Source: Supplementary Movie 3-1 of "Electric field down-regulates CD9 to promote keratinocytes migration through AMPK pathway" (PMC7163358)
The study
The authors culture HaCaT cells (a human keratinocyte line) and primary mouse keratinocytes, expose them to a direct electric field of 200 mV/mm like that at skin wounds, and test how the field, CD9 and AMPK signalling relate to cell migration.

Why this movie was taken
It is the no-field condition for HaCaT cells infected with an adenovirus that overexpresses CD9 fused to GFP (Ad-CD9). Companion movies show the same cells in the field, and cells with the empty GFP vector with and without it. Single panel, greyscale transmitted light (it looks like phase contrast, which the paper does not state); no fluorescence is shown, so the GFP is not visible. Images were taken every 5 min for 3 h (37 frames). No clock or scale bar is printed. No field is applied, so no direction in the image is cathode or anode.

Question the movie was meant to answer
How do individual CD9-overexpressing cells move over 3 h without an electric field, for comparison with vector-control cells and with cells in the field?

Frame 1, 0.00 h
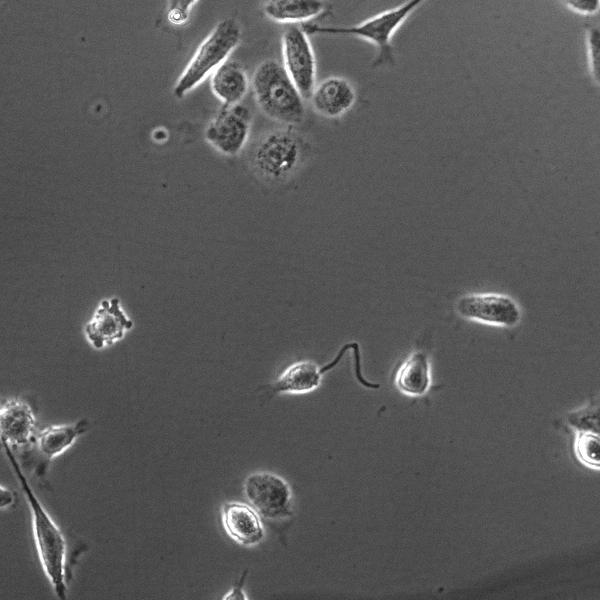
These are single HaCaT keratinocytes, skin epithelial cells that crawl by extending an actin-driven front, gripping the substrate through integrins and using myosin to pull up the rear. CD9 is a tetraspanin that groups integrins and other partners into membrane complexes, so excess CD9-GFP could alter adhesion, protrusion or rear release. In other work, keratinocytes lower CD9 as they migrate into wounds, and CD9 overexpression slows HaCaT scratch closure [PMC3797697]. With no field applied, any polarity should come from the cells or their neighbours, and paths should share no common direction; this is the baseline for directed movement and speed.

The cells are sparse and varied in shape, so many can move without a neighbour's restraint, while a loose group still touches at its borders. Several cells are rounded and phase-bright, suggesting weak spreading, whereas others lie flatter or are stretched into spindles. The central cell already looks polarised: a faint, thin protrusion spreads from one end and a long, dark strand trails from the other. The strand is sharply kinked yet of even thickness, so it may be a slack tail or an attached fibre rather than a stretched rear. One isolated cell is covered in knobs, either blebbing or dying. A still frame cannot show who is moving, nor how much CD9 each cell carries.

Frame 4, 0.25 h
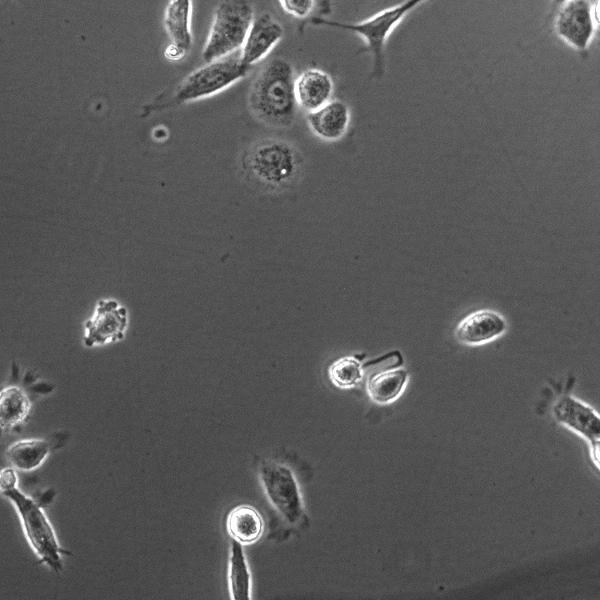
Without a field, the cells are highly motile but share no direction, as expected if each sets its own polarity. The central cell reverses: its thin front is lost, then the body rounds, brightens and shifts toward its strand, suggesting weaker adhesion with myosin pulling it in. The strand's kink travels with the cell and the strand folds into a hairpin, so it is not anchored along its length. It bends without obvious stretching in the first five minutes, which fits a slack tail or an attached fibre. The neighbour moves in and meets the strand, so contact may contribute to the rounding, although that was already under way.

The flat cell beside the bright round one extends a broad lamella away from it, then replaces this with protrusions at both ends, gaining little ground as its front is repeatedly reassigned. In the loose group, one blocky cell slides along its neighbours and stretches into a spindle. The knobbed cell reshapes its blebs without moving, so contractile activity alone is not carrying it anywhere. No vector control is shown, so none of this can be assigned to CD9.

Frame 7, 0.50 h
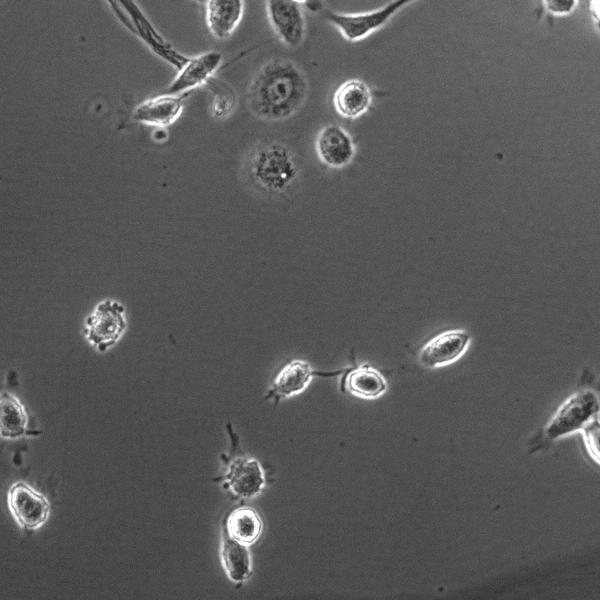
Without a field, the keratinocytes keep choosing fronts individually, and the loose group disperses as weak contacts fail. The two small rounded cells in the group stay touching at first, then separate, while the two flat cells beside them stay spread and nearly still. Another cell enters across the group on long, wavy strands that run past its body to a small bright coil on its far side. They could be tails, but strands continuing beyond the cell fit attached fibres better than a slow rear.

The central pair also parts. The left cell moves away, elongates and builds a fresh protrusion opposite its neighbour, a reversal that resembles contact inhibition of locomotion. The hairpin opens into a straight span between the two cells while the rest of the strand stays folded against the right cell, so the span is probably under tension but slack remains; which cell owns the strand is now uncertain.

The flat cell loses its lamella, compacts against the bright round cell, then grows narrow spikes. The spindle below that round cell shortens too, suggesting rear retraction. The isolated oval cell instead advances steadily, showing that persistence needs no field.

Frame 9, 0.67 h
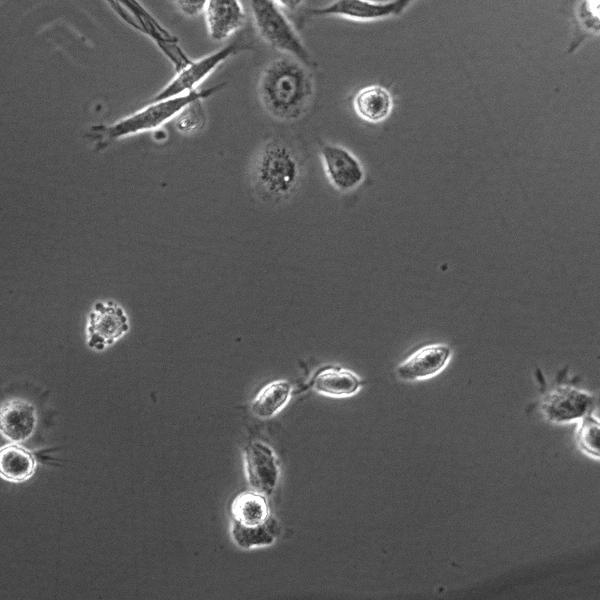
The cells still set direction individually, but contacts now link some of their movements. The central pair's separation proves incomplete: the right cell stretches along the strand, then slides after its partner as the visible span shortens and the rest of the strand arches over the right cell. The strand may be guiding or pulling it, though the retreating cell keeps moving away.

The flat cell replaces its spikes with a broad lamella within five minutes, then narrows and protrudes away from the bright round cell. That cell and the shortened spindle keep up in contact, supporting rear retraction in the spindle. Near the edge, another cell rapidly joins its neighbour; both round, and the fine spikes left on the mover's far side are probably retraction fibres.

The two crossing cells instead elongate strongly, probably as opposite ends pull on adhesions. The oval cell keeps its heading, while the two formerly touching cells from the loose group move along different paths, so no field-like alignment is evident.

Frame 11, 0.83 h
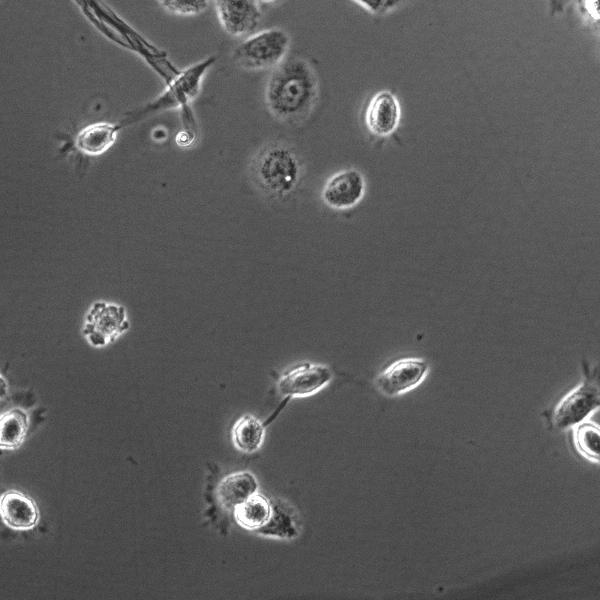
The keratinocytes keep reassigning their fronts, and most contacts behave as brief encounters rather than stable junctions. The flat cell gives up its heading: it retracts toward the bright round cell, then spreads a ragged, ruffling front off to one side. The left central cell was closing on its leading lamella, so contact may have triggered this. The shortened spindle stops following and extends a lamella away on the opposite side, so the earlier trio movement did not last. The round cell between them barely shifts.

The right central cell rounds within five minutes, then re-elongates, while its strand straightens as the left cell pulls away; tension is probably returning. It now also has a faint process toward the oval cell, which still advances. At the edge, the cell that had just joined a neighbour separates.

Of the crossing cells, one compacts strongly toward its spiky end, with a thin link still joining the pair, suggesting delayed rear detachment. The knobbed cell stays put.

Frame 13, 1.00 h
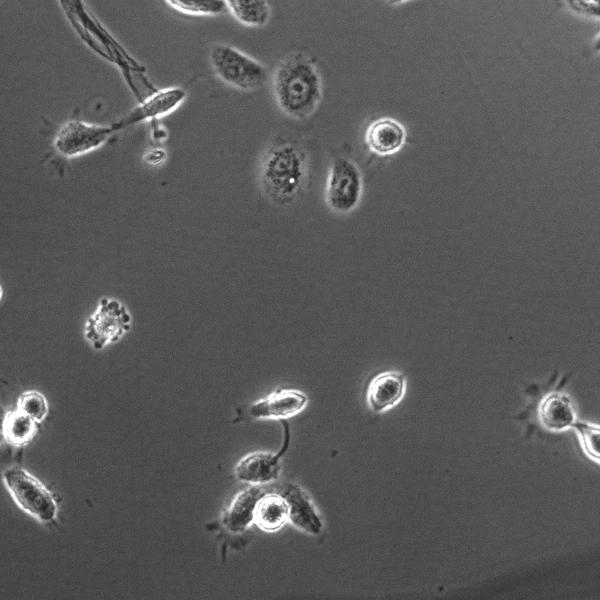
The keratinocytes cycle within minutes between spreading and contraction, so encounters redirect them without holding them together. The right central cell stretches until its process meets the oval cell, then abruptly withdraws it and shortens toward its opposite, already protruding end. This resembles contact inhibition, though that competing front could also have won without the contact. The oval cell compacts but keeps its earlier heading. The strand between the central cells bends again, so tension drops as the right cell draws in; meanwhile the left cell spreads and closes on the trio. There, the flat cell shifts its protrusions and swings around the bright round cell.

The crossing cells stay linked: one rounds, then spreads again, while the other pulls in its far tip and slides toward it. Their long strands shift sideways with them, which weakens the idea of a firmly anchored rear; they may be loosely held tails or attached fibres.

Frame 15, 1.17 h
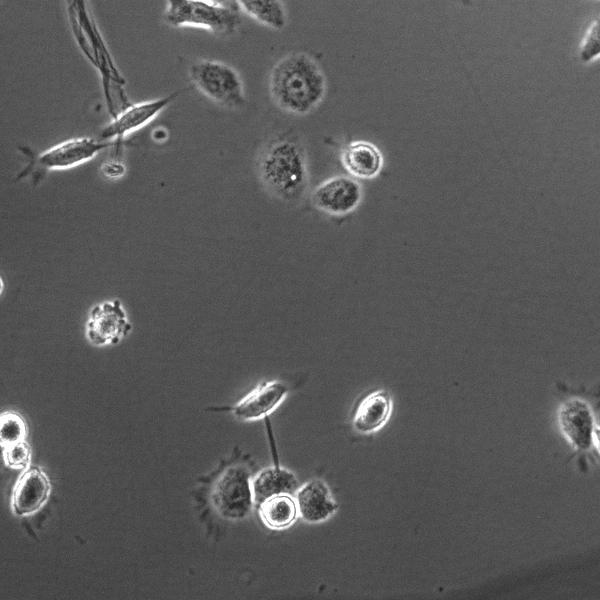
The keratinocytes again polarise through local contacts, now most clearly around the bright round cell. The left central cell rounds up, then spreads into the gap beside it, turning the trio into a cluster of four. The flat cell builds a broad, spiky lamella and the spindle shortens with a ragged front, both on their free sides, as if contact suppresses protrusion at the shared borders. The strand to the right central cell pulls straight again, probably retensioned as its ends separate.

The crossing cells shift together, the leading one elongating behind a forked front. Their strands continue past the trailing cell to a small bright body that is dragged along, favouring attached fibres or debris over anchored tails.

In the loose group, the small round cell crawls into contact with its neighbour while another leaves a flat cell. The oval cell keeps its heading unaided, whereas the knobbed cell still goes nowhere.

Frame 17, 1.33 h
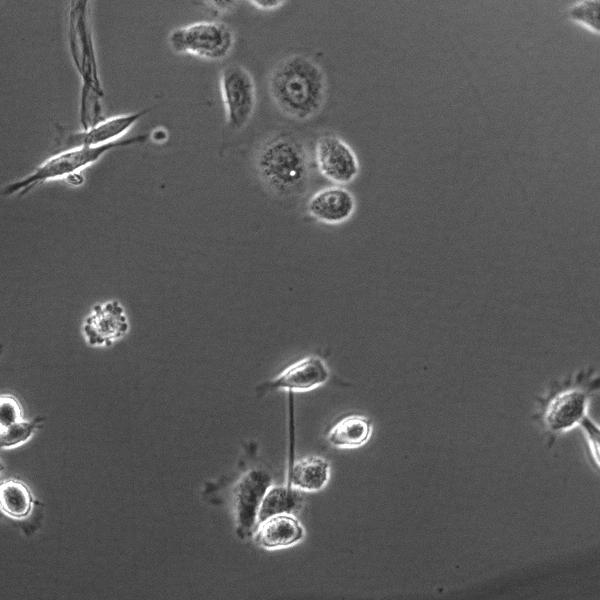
The keratinocytes keep making and breaking contacts, and the cluster of four is already rearranging rather than maturing into a stable sheet. The former spindle cell leaves the bright round cell and slides around the cluster to the strand's base, while the round cell flattens into an oval. The flat cell withdraws its broad lamella, briefly protrudes at one end and then elsewhere, yet stays pressed against the left central cell; sharing a border limits protrusion there but does not fix a front.

The right central cell rounds, then tapers behind a blunt new front and moves off. The visible strand nearly doubles in length and stays straight, but it only reaches about the length it had when kinked at the start. The cells are therefore probably pulling out stored slack rather than drawing new tether, and the pull does not stop the right cell.

The leading crossing cell stretches into a long spindle alongside its partner, with the strands and small body still dragged along. In the loose group, the small round cell spreads within five minutes and then reaches a flat cell. The oval cell now nears the cluster.

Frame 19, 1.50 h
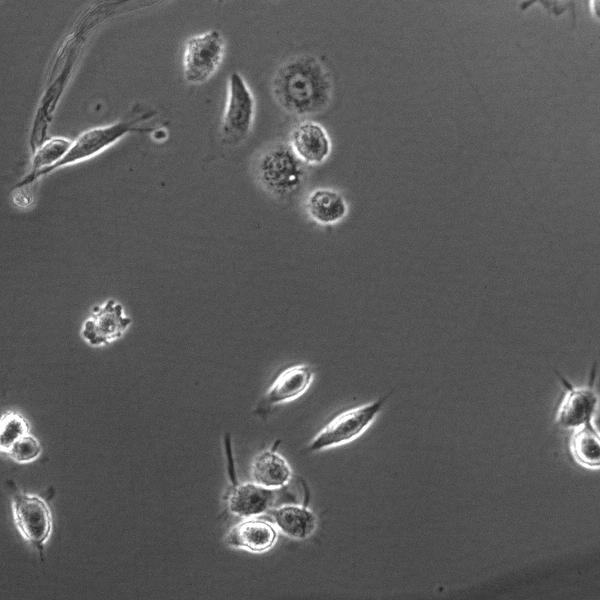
The right central cell comes free of the strand, and the central cells contract. The right one first stretches to both sides with the strand still attached; then the link is gone and the cell shortens into an oval instead of springing forward, so strand tension was not all that held it back. A curved length on the left central cell is probably the released strand gone slack, but other thin processes in the cluster make this uncertain.

Below, the flat cell rounds up and moves inward while the left central cell slips out from between its neighbours. The four stay in contact, now more compact, probably through contractility and weak, sliding adhesions.

The oval cell loses its steady heading: its body stalls near the cluster and stretches into a spindle, with one tip reaching away, though no contact is seen. Unaided persistence is therefore temporary. The leading crossing cell turns back too, and its strand-bearing partner slides past it. In the loose group, the small round cell leaves one neighbour and wedges between the two flat cells. The knobbed cell keeps blebbing in place.

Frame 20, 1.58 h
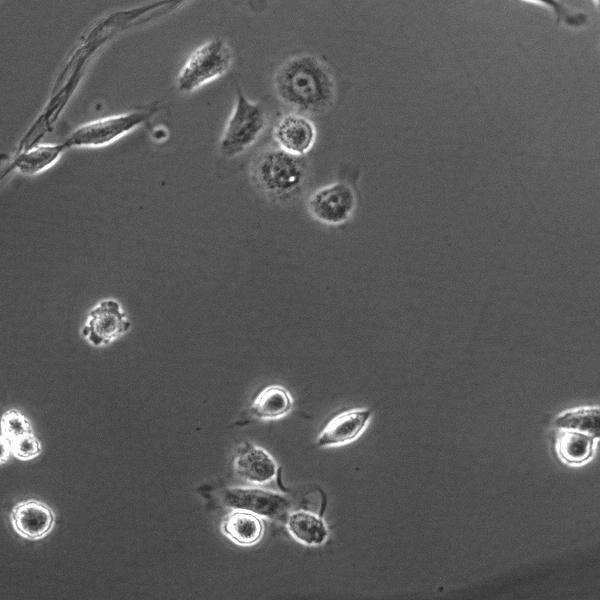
The keratinocytes mostly contract in this interval, but each on its own, as expected without an outside cue. The right central cell rounds up and shifts toward the cluster, leaving faint processes on both sides, while the stretched oval cell withdraws its far tip and shortens, so its reach away did not become a new heading. Near the edge, a lone spindle loses every process and becomes a bright sphere within five minutes. Division is possible, but no chromosome plate or furrow shows, and earlier cells re-spread after similar rounding, so adhesion loss under myosin tension is the likelier cause.

The cluster loosens. Its middle cell loses a long upright process and stretches sideways behind a new front on its free side, while the outer cell, the former left central one, edges away, still joined by a slack, arched strand. That strand is probably the one the right central cell released.

The crossing cells, lately side by side, now lie end to end in reversed order: the strand-bearing cell is ahead and compact, and its former leader trails behind, elongated. The knobbed cell remains in place.

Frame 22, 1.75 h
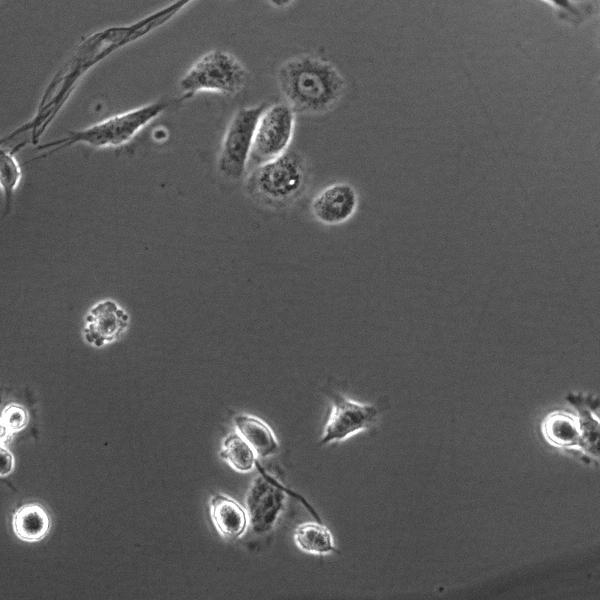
The keratinocytes mostly re-spread after their contraction, again without a shared heading. The right central cell stays rounded as it closes on the cluster, then flattens against its upper cell, which compacts, so losing its strand did not stop it crawling. The cluster's middle cell shortens, then spreads broadly in a new orientation while the bright round cell starts to elongate. The outer cell moves away, and the curved pieces noted earlier now look like one continuous strand straightening between it and the upper cell; most of the old tether may thus have survived.

The oval cell extends several points at once, suggesting competing fronts with none dominant. The crossing cells finally separate, one rounding toward the edge while its partner touches a blocky cell that then broadens. In the loose group, the small round cell elongates and two cells align along a shared border.

The lone sphere has stayed round for ten minutes without a furrow, making mitosis somewhat more plausible than I suggested, though detachment remains possible.

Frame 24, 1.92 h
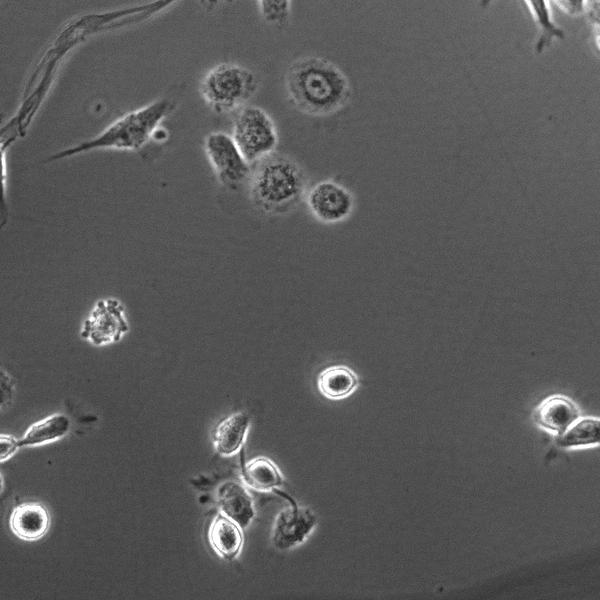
The keratinocytes keep sliding past one another in the cluster, so its contacts hold position only loosely. The right central cell and the upper cell swap places: both round up, then the upper cell elongates and crawls out while the right one moves in beside the outer cell. A strand now trails from the upper cell and appears to continue past the right one to the outer cell, supporting a surviving tether. The outer cell flattens within five minutes and shifts back toward the cluster as the strand bows, so slack fits its return better than steady pulling. The middle cell compacts, with dark patches beyond its free side that are probably ruffles on a thin lamella.

The oval cell loses its competing points and rounds up, drifting away from the cluster. The remaining crossing cell drops its contact with the blocky cell, which then rounds; the long strands stay with its departed partner at the edge. The lone sphere still shows no furrow, leaving mitosis unresolved.

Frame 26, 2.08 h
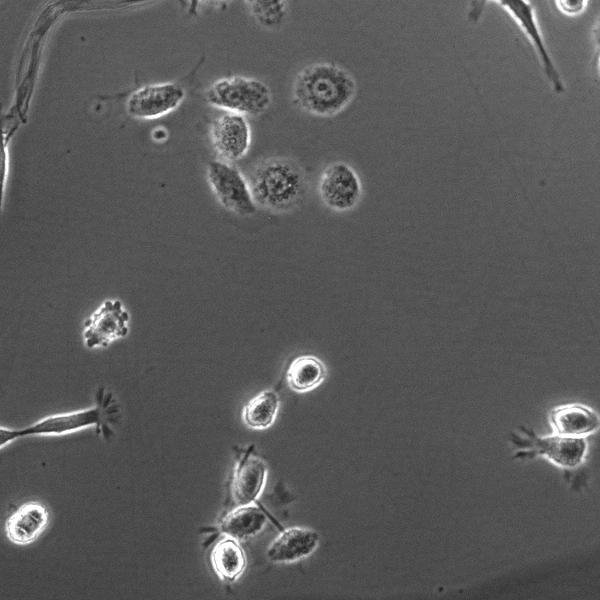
Mitosis now explains the lone sphere, so my suggestion that it had merely lost adhesion was wrong. Within five minutes it lengthens and two dark bands appear across it, most likely chromosome sets separating in anaphase. No furrow is visible yet. Its half hour or so of rounding fits the time cells need to build a spindle and align chromosomes.

In the cluster, the upper cell breaks away. It first pulls its strand straight while sending a faint process toward the oval cell; then the strand is free at that end and left standing on the right central cell, while the length to the outer cell remains taut. The upper and oval cells approach and are bridged by the process, so contact or mutual attraction could be guiding both. The right central and middle cells re-spread and reorient.

Near the dividing cell, another extends a fan of radial ribs, probably actin bundles in a thin lamella. In contrast, the spindle beside the loose group withdraws its tail into an oval. Headings remain unshared.

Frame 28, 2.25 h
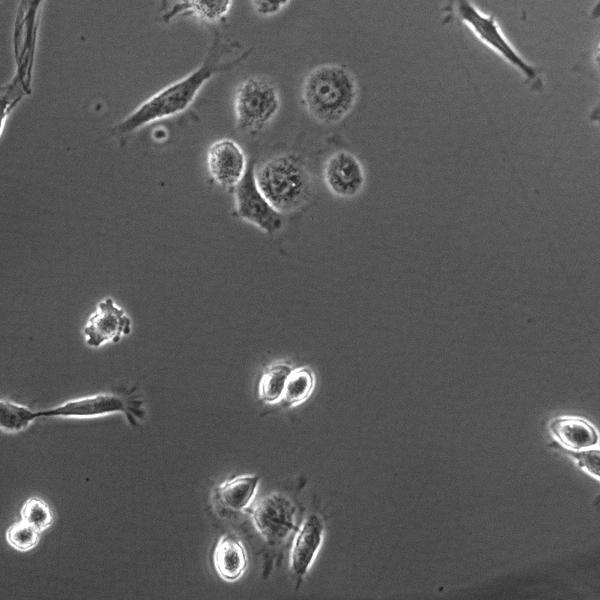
The sphere completes its division, confirming mitosis: within five minutes of the apparent anaphase, cytokinesis has pinched it into two similar daughters. Five minutes later they remain round and in contact, so they have yet to re-spread, and whether the final bridge between them is cut cannot be seen.

The upper and oval cells close their gap as the linking process shortens to nothing, then turn until they lie side by side. A contractile bridge is one explanation, crawling by both cells another; at first, contact holds them together rather than repelling them.

In the cluster, the middle cell flattens and moves between the right central and outer cells, leaving the bright round cell alone. The outer cell rounds, then re-elongates upright with its strand still attached, now crossing the middle cell.

Beside the loose group, the oval that withdrew its tail stretches into a long spindle with a forked end, while contacts within the group break and rearrange. The ribbed fan advances and reshapes, probably renewing its adhesions as it goes.

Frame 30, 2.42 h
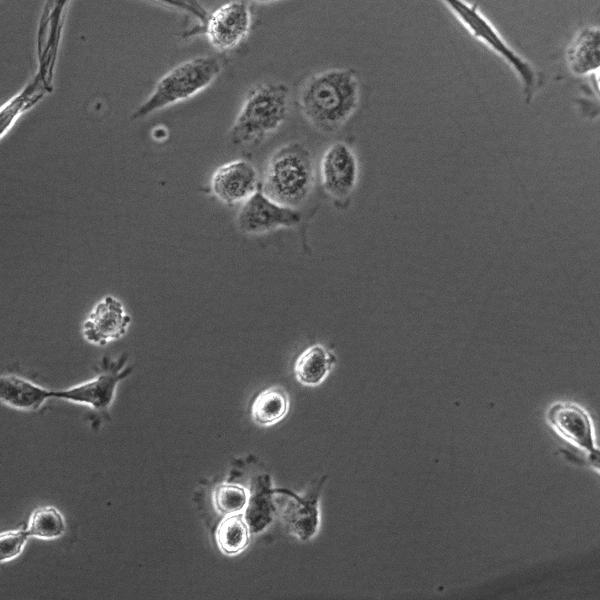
The newly divided daughters begin to part and re-spread, and a short, thin link now drawn out between them shows the final cut was probably still pending. It is most likely the intercellular bridge, though a retraction fibre could look the same. One daughter was already roughening its edge five minutes earlier; both now taper toward the link, as if crawling apart.

The upper and oval cells also separate: they pivot end to end while touching, then leave a clear gap. Which is which is no longer certain, because they turned while pressed together. The smooth, bright one, probably the oval cell by its look, now lies nearer the cluster, and the grainier one, with a small knobby protrusion on its far side, lies farther out. Their attachment was brief and never became a stable junction.

In the cluster, the bright round cell finally moves, reaching the right central cell as that cell rounds. The outer cell spreads a lamella back toward the middle cell, and their strand goes slack into an arch.

The ribbed cell shortens and splits its front into two opposed sets of protrusions, so its advance stalls. Beside the loose group, the forked spindle retracts its branched end. Headings remain unshared.

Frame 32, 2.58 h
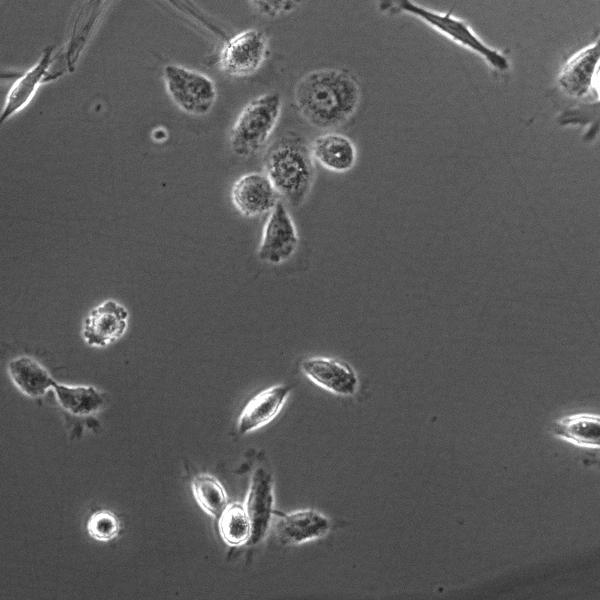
The probable daughters finish separating: the one in view spreads with spikes on its far side, drawing their link into a longer neck, then five minutes later lies free and rounded farther along. The link has therefore broken, slipped off or been cut. Rounding now probably reflects loss of grip after release, not another mitosis.

The ribbed cell resolves its competing fronts. It briefly condenses one set into a single arm toward the knobbed cell, then withdraws it, keeps the opposite set and draws closer to its linked neighbour. Contact with the knobbed cell is uncertain, so front competition explains this equally well.

The upper and oval cells elongate in turn, the one nearer the cluster first, with tapered ends facing each other, as if their last contact marked their rears. In the cluster, the middle cell stretches upright, the right central cell elongates outward, and the outer cell pulls in its lamella, then stretches sideways as its visible strand shortens. One loose-group cell rounds, then moves outward with a pointed rear still touching the group. Headings remain unshared.

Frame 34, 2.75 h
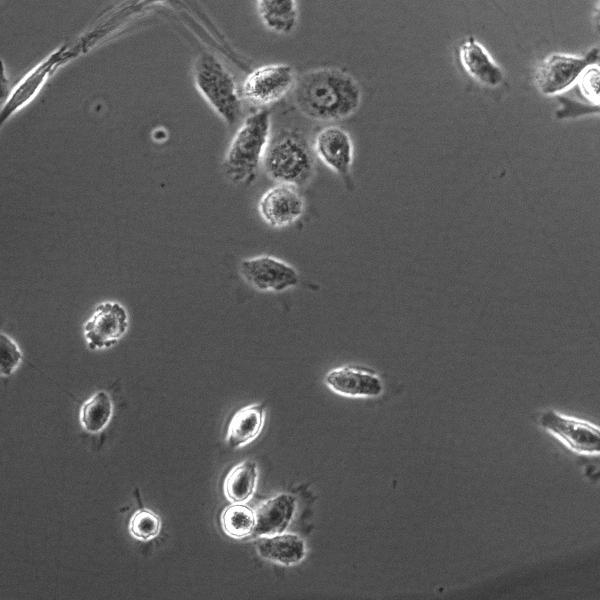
The keratinocytes release old attachments and re-form contacts elsewhere, again without a shared heading. The tapered loose-group cell frees its rear, compacts, then elongates sideways with a new thin process. Behind it the group tightens: the angular cell stretches in, and the strand-bearing cell crawls against a flat cell with its strands in tow. The spindle near the edge stays long, then collapses toward one end within five minutes, suggesting abrupt rear release.

The ribbed cell and its neighbour, which had been closing, move apart. Their neck thins to a straight thread, then nearly vanishes as the ribbed cell contracts, leaving probable retraction fibres. The upper and oval cells also part. The one farther from the cluster travels blunt end first, supporting the idea that contact marked its rear.

In the cluster, the outer cell slides beneath the middle cell; their strand bows, then is no longer visible, so whether it lies hidden against the cells or was released is unclear. The probable daughter shifts while rounded, probing with fine processes but still not re-spreading.

